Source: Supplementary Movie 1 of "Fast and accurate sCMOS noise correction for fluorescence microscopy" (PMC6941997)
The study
Scientific CMOS (sCMOS) cameras are fast, but each pixel has its own offset, gain and readout noise, so pixels can flicker without any change in the sample. The authors propose a computational correction, ACsN, which combines camera calibration, noise estimation and filtering based on similar image patches in space and time, and test it on many kinds of microscopy.

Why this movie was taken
It is one of the live-cell tests in wide-field fluorescence microscopy. Live human embryonic kidney (HEK 293) cells, with no experimental treatment described, had their mitochondria labelled with MitoTracker Green. The same recording is shown twice: left, "Raw"; right, "ACsN", after processing. The dark-red-to-yellow colours are a display scale in which brighter means more signal; they are not separate markers. There are 100 frames at 50 Hz (20 ms exposure, 20 ms apart), with the printed clock running from 0 to 1980 ms. Scale bar 5 µm.

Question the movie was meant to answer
How do the mitochondria and the background look, and change from frame to frame, in the raw and the processed versions of one fast recording?

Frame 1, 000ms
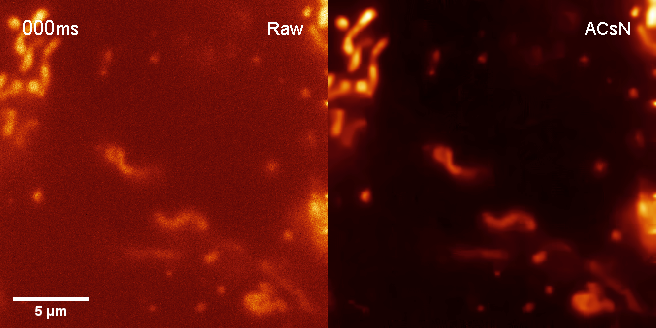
The system is the mitochondrial population of living, untreated HEK 293 cells. Mitochondria make ATP by respiration and buffer calcium. In mammalian cells generally, mitofusins and OPA1 fuse them, Drp1 divides them, and kinesin and dynein carry them along microtubules, often at tenths of a micrometre per second or faster. MitoTracker Green enters mitochondria and binds matrix proteins, so its signal reports where mitochondrial mass lies and is a poor gauge of moment-to-moment membrane potential. Two seconds sampled every 20 ms should catch jiggling and short runs but little remodelling; the test is whether such small motions can be told from pixel flicker.

At the start the mitochondria are mixed in form. One crowded group holds short, bright rods, some joined end to end with beadlike swellings, which could be one continuous organelle or several touching. In the sparse region, probably thinner cytoplasm, lie isolated, bent tubules a few micrometres long and small dots, either fragments or tubules seen end-on. Dim, blurred members probably sit out of focus, as wide-field collects light from all depths. The raw version lays a grainy haze over the sparse region that processing largely removes, while the same organelles remain in both, so most of that grain is not mitochondrial structure. One frame cannot yet show movement.

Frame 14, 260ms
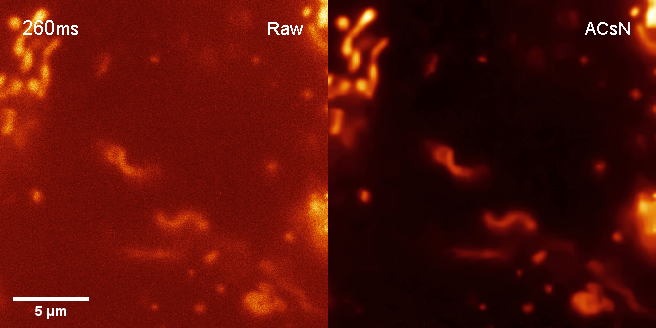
Most mitochondria hold their place and shape while a few small or loosely held ones move. The crowded rods and the two bent tubules barely shift, as expected if cytoskeleton and packed cytoplasm restrain them. The small dot below the long, faint tubule travels about 1.5 µm toward the brighter cluster in uneven steps, keeping one overall direction. Its mean speed, 5 to 6 µm/s, exceeds typical mitochondrial transport (0.3 to 0.9 µm/s for retrograde runs in other cells, PMC10011603), so it may be a tiny fragment, a dye-bearing vesicle or a loose particle; the label alone cannot tell.

The small two-part mitochondrion in the sparse region loses its distinct lower bead and becomes one blurred streak, and the side arm of the dim one beside the crowded group fades without vanishing. The lone dot at the lower edge nearly disappears around 100 ms and is sharp again by 260 ms. All three probably tilted or moved in depth: bleaching would have dimmed their steady neighbours too and could not reverse, and nothing shows fusion or division. The running dot and the flickering one behave the same way in the raw version, so they are not products of processing.

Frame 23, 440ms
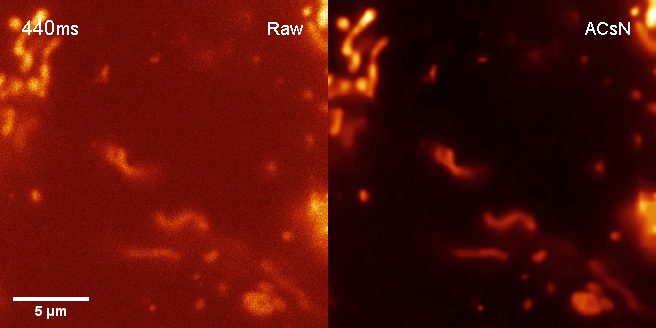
Several loosely held mitochondria are tilting or shifting in depth, while the crowded rods and the S-shaped tubule stay put. The small sparse-region mitochondrion that had blurred into a streak regains a bright bead at its upper end by about 360 ms, and by 440 ms it is a narrow body with a short, bent tail. The long, faint tubule sharpens along its length with its far end in place, and its near end begins to show a slight bend. The side arm of the dim organelle beside the crowded group brightens again. Recovery this fast argues against bleaching and fits focus change; 180 ms is too short for new mitochondrial mass to explain it. Thermal agitation and cytoskeletal jostling probably drive it, though the movie does not separate them.

The dot that had run toward the brighter cluster stalls until about 400 ms, then steps some 0.4 µm along its old heading by 440 ms. Stop-and-go transport would do this; a loosely confined particle could too, but has no reason to favour the same direction. The recovered bead, the sharper tubule and the dot's step appear in the raw version too.

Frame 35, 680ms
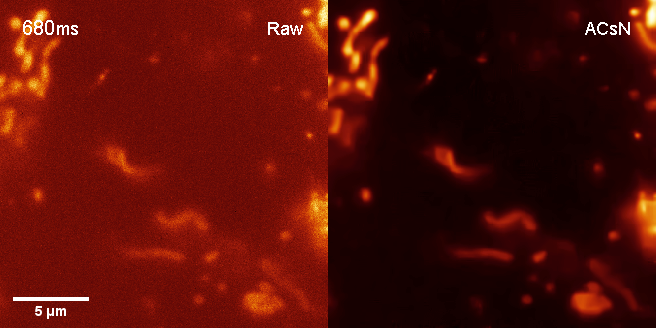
The mitochondria again divide into anchored and loose members, and the loose ones change independently. Near the brighter cluster, a dim, elongated body contracts by about 560 ms into a compact, bright dot that persists to 680 ms. Meanwhile the lone dot at the lower edge stays sharp until about 620 ms, then spreads into a faint blur. Opposite changes while the crowded rods and S-shaped tubule hold steady argue against whole-stage focus drift or bleaching, and fit separate bodies tilting or moving in depth. The small sparse-region mitochondrion loses its bent tail and becomes a thin streak with a bright centre, shifted about 0.35 µm, so it probably turned again.

The large, lobed mass near the lower edge changes shape: the notch between its body and its side projection fills, probably because the projection folds or tilts against the body, though packed neighbours sliding together would look the same. The long tubule's near end creeps out about 0.3 µm while its far end barely shifts. It may be straightening, being pulled, or tilting into focus; growth is unlikely in 240 ms. The dot that ran earlier moves another 0.6 µm on the same heading. These changes appear in the raw version too, though harder to see through the grain.

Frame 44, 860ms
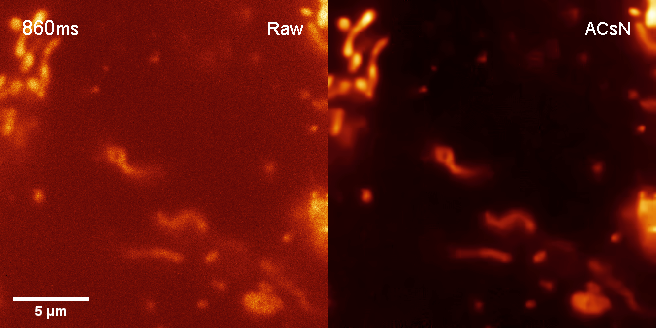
The small sparse-region mitochondrion pulls apart into two bodies. It keeps its streak shape until about 760 ms; a waist then forms and empties within some 60 ms, leaving two dots about 1 µm apart at 800 ms and 1.5 µm apart at 860 ms. The upper dot stays nearly put, so the widening comes from the lower one, which covers roughly 0.8 µm in 100 ms. Fission with recoil could do this, but so brief a waist cannot tell a pinch from two touching bodies parting. The two-part form at the start suggests two bodies already loosely joined or merely overlapping; a dim or defocused bridge could still link them. Both dots appear in the raw version.

Below the long tubule, the opposite happens: the dot that ran at the start moves on until it and its neighbour form one elongated spot by about 840 ms, which shows contact or overlap, not fusion. It has kept one heading for about 3 µm in runs and pauses, so transport or flow now fits better than confined jiggling. Near the far side, a thin strand joins two neighbouring bodies from about 740 ms, probably a tubule entering focus. The larger bent mitochondrion's head shows a dim centre, perhaps a loop coming into focus. The crowded rods hold still, again arguing against stage motion.

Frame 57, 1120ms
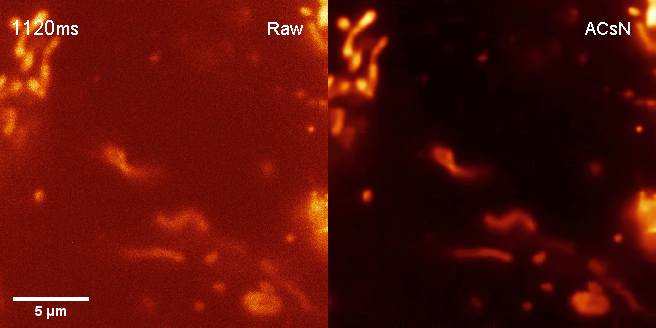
The pair that had just separated loses one visible member, while the other follows it. The lower dot smears into a dim streak by 900 ms and is only a wide, faint haze by 1000 ms, thinning away over the next 100 ms. Light that spreads before it disappears fits a body leaving focus, as does the steadiness of its neighbours. The upper dot drifts about 0.9 µm toward its partner's last position, most of it before 1000 ms, then nearly stops and dims. Recoil after fission should drive two daughters apart, so this weakens that reading; a hidden tether, shared cytoplasmic flow or loose independent motion could explain it.

Other bodies also move in depth. The lone lower-edge dot sharpens for only about 60 ms near 1000 ms. The strand near the far side is gone by 1020 ms while the bodies it joined remain, and a trace of it returns by 1120 ms, which fits a tubule crossing focus better than division. The lobed mass near the lower edge finishes smoothing into an oval, its side projection no longer distinct; folding or overlap could do this without fusion. The small dot above the large cluster sharpens. The dim centre in the bent mitochondrion's head is faint at 1120 ms, so the proposed loop remains uncertain. The touching dots now form one compact spot. The crowded rods and S-shaped tubule stay anchored.

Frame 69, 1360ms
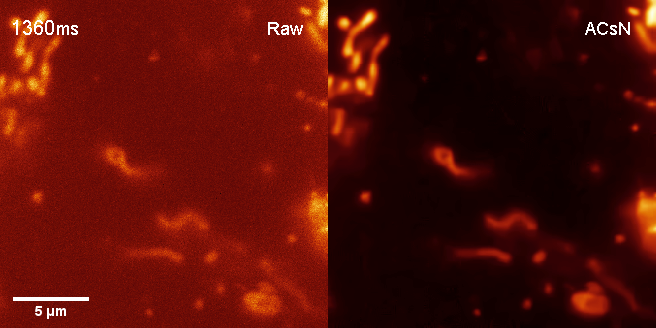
The loose mitochondria keep shifting in depth, and some now make repeated round trips. The lone body at the lower edge, mostly a faint blur since about 640 ms apart from its brief return near 1000 ms, condenses into a small, sharp dot between 1160 and 1200 ms and remains so, about half a micrometre nearer the edge. Bleaching could not reverse like this, so the earlier fading was probably a move out of focus. The thin strand near the far side is back from about 1140 to 1200 ms, disappears, and shows again from 1320 to 1380 ms, so it is probably one lasting tubule that crosses the focal plane, not a link made and broken each time. The raw version shows both sets of changes.

The bent mitochondrion's head develops a clearer dim centre from about 1240 ms, strongest near 1360 ms, which strengthens the looped-tubule idea. A hollow, swollen end remains possible; the loop more likely tilted into focus than formed this quickly.

The tiny bright dot above the large cluster wanders back and forth, ending about 0.3 µm away, as a confined particle might. The separated pair's lost member does not return, while the touching dots stay compact. The crowded rods and S-shaped tubule remain anchored.

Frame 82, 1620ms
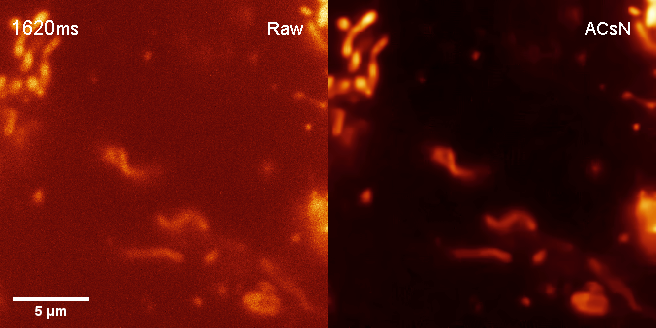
Small, loose mitochondria keep drifting while anchored ones hold, and two dots now move with a consistent heading. The isolated upper dot slides about 0.4 µm toward the crowded rods between roughly 1440 and 1620 ms. Its mean speed, 1.5 to 2.5 µm/s, could be motor transport at the fast end or cytoplasmic drift; this run is too short to decide. The dot beside the bright cluster creeps 0.3 µm closer to it and has now covered about 0.7 µm on that heading since 680 ms. That pace, about 0.8 µm/s, falls within the range known for mitochondria carried by motors (PMC10011603), though flow could match it.

The dot at the lower edge, which had returned to focus, fades almost completely by 1620 ms, and the dot nearest the oval cluster also dims and blurs. Another loss by the same lower body fits repeated excursions in depth.

The bent mitochondrion's head changes from a ring to a narrow slit by 1620 ms, as a loop might when tilting, though a deforming swollen end remains possible. Near the far side, the thin strand between two neighbouring bodies comes back from about 1440 ms and now stays until 1620 ms. Its earlier comings and goings make a tubule in and out of focus likelier than fusion. The crowded rods and S-shaped tubule stay anchored.

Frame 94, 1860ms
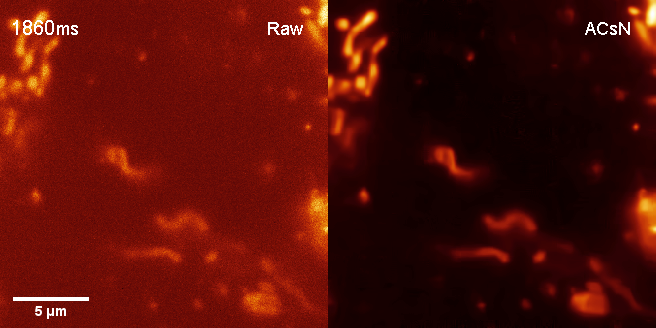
The loose mitochondria go on moving independently, and the lone upper dot keeps its heading. It slides another 0.4 µm or so toward the crowded rods, slowing near the end. With the earlier run that makes about 0.8 µm over some 400 ms, which favours directed movement over confined jiggling, though motor transport and cytoplasmic drift remain unresolved. The dot beside the bright cluster also creeps on and blurs into the cluster's glow, having covered about 1 µm on one heading since 680 ms.

The thin strand linking two bodies near the far side dims by 1660 ms and is gone by 1700 ms, as both bodies blur and one shifts about 0.4 µm away. Because bodies and strand fade together, and the strand has already vanished and returned before, a tilted tubule leaving focus explains this better than fission, though a broken link is possible.

The lower-edge dot reappears briefly near 1660 ms and again by about 1800 ms, in the raw version too, fitting repeated depth excursions. The long tubule bows a little more while its near end draws back by about 0.1 µm, as a bending body would. The oval cluster keeps its shape and the small lobe on top that it has carried from the start. The crowded rods and S-shaped tubule stay anchored.

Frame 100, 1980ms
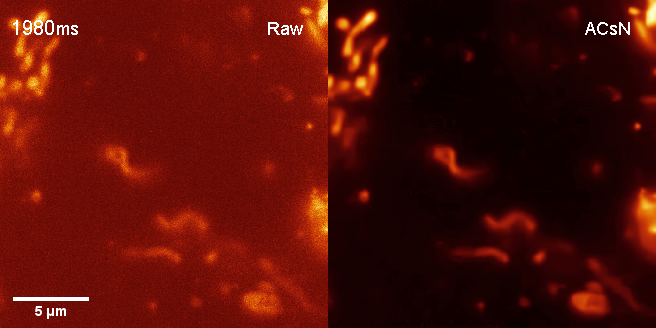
The mitochondria end the recording as they began, with anchored networks among loose members that turn and drift independently. Near the far side, above the tiny bright dot, one of the two bodies the strand had joined draws out by 1960 to 1980 ms into a short, bent streak extending away from the edge, probably a tubule tilting into the focal plane. Its former partner, which had stayed at the edge as a faint blur, sharpens into a short rod by about 1900 ms and stays. Because its signal never left the edge, it more likely turned or rose into focus than slid in from outside. Both changes appear in the raw version, so they are not products of processing.

The lone upper dot now shifts only about 0.1 µm and blurs, so its directed run has paused or ended, which still fits either stop-and-go transport or fading drift. The bent mitochondrion's head fills in slightly, leaving loop versus swelling open. The crowded rods and S-shaped tubule barely move. Across the two seconds, no fusion or fission is established; movement in depth and tilt explain most of the changes.

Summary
Mitochondria in these untreated HEK 293 cells behaved as two populations. MitoTracker Green marks mitochondrial mass, so the movie reports position and shape, not ATP output or membrane potential. From 0 to 1980 ms, the crowded rods and S-shaped tubule held within about 0.1 µm, probably restrained by cytoskeleton and crowding. Loose bodies moved independently. One small dot ran about 1.5 µm by 260 ms, then went on in runs and pauses along the same heading, about 3 µm in all by 800 ms, until it met its neighbour. A two-part body blurred, sharpened by 440 ms, and separated into two dots at 800 to 860 ms; the lower spread into haze and was lost by about 1100 ms. The lower-edge dot left and re-entered focus repeatedly from the first 100 ms onward, and a strand between two bodies near the far side appeared and vanished several times between 740 and 1700 ms. A lobed mass near the lower edge smoothed into an oval between 440 and 1120 ms. A lone upper dot slid about 0.8 µm between 1440 and 1860 ms, and a dot beside the bright cluster crept about 1 µm toward it after 680 ms. Steady neighbours and reversals argue against bleaching or stage drift; tilting and movement in depth explain most changes. Such fluctuations probably reflect thermal and motor-driven agitation of the cytoplasm. Neither fusion nor fission was established.

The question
The movie answers this clearly by eye, but only partly as a test of accuracy. Throughout, raw mitochondria lie under grain and a raised background, which weakens the faint dots most. In the processed version the background is dark and smooth, its frame-to-frame flicker roughly three to five times smaller on the display scale, and tubule edges and the bent mitochondrion's head are easier to follow. Bright organelles keep their place and shape in both, and the tracked dots follow almost the same paths in both, as do the flickering dot and strand, so these events belong to the sample or its focus. Blur around thick clusters persists, as expected for out-of-focus light. Faint ripples appear in the darkest processed areas, so the weakest texture there should not be read as structure. Without a ground truth, the movie cannot separate camera noise from photon noise, or exclude smoothing of the faintest details.

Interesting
First, the bent mitochondrion's head has a faint dim centre from the start, nearly lost at times such as 1120 ms, and a clearer one from about 1360 ms to the end. It could be a looped tubule tilting or a swollen, hollow end; in uncoupled cells, ring-like mitochondria proved to be indented spheroids (PMC5762872), a third possibility, although nothing here reports uncoupling. I am moderately confident in the ring, unsure of its cause. Fast volumetric super-resolution with matrix and outer-membrane labels would tell.

Second, the long tubule is only slightly bent at 440 ms and bows roughly twice as much by 1980 ms, while its far end stays put. Its near end draws back late as the bow deepens. Local pulling or cytoplasmic forces could bend a partly tethered organelle. I am fairly confident of bending, though tilt may contribute. Microtubule co-imaging, with nocodazole or ATP depletion, would test this.

Third, small dots differ in pace: one averaged 5 to 6 µm/s before 260 ms and later resumed its heading, the lone upper dot reached about 2 µm/s, and the dot beside the bright cluster kept near 0.9 µm/s. Only the slowest sits within speeds known for mitochondria (0.3 to 0.9 µm/s, PMC10011603); dynein complexes in human cells average about 1.2 µm/s (PMC13016606). The fastest may be a vesicle or particle carried by flow. My confidence in identity and mechanism is low. A second mitochondrial marker, longer 3D tracking and motor inhibition would help.

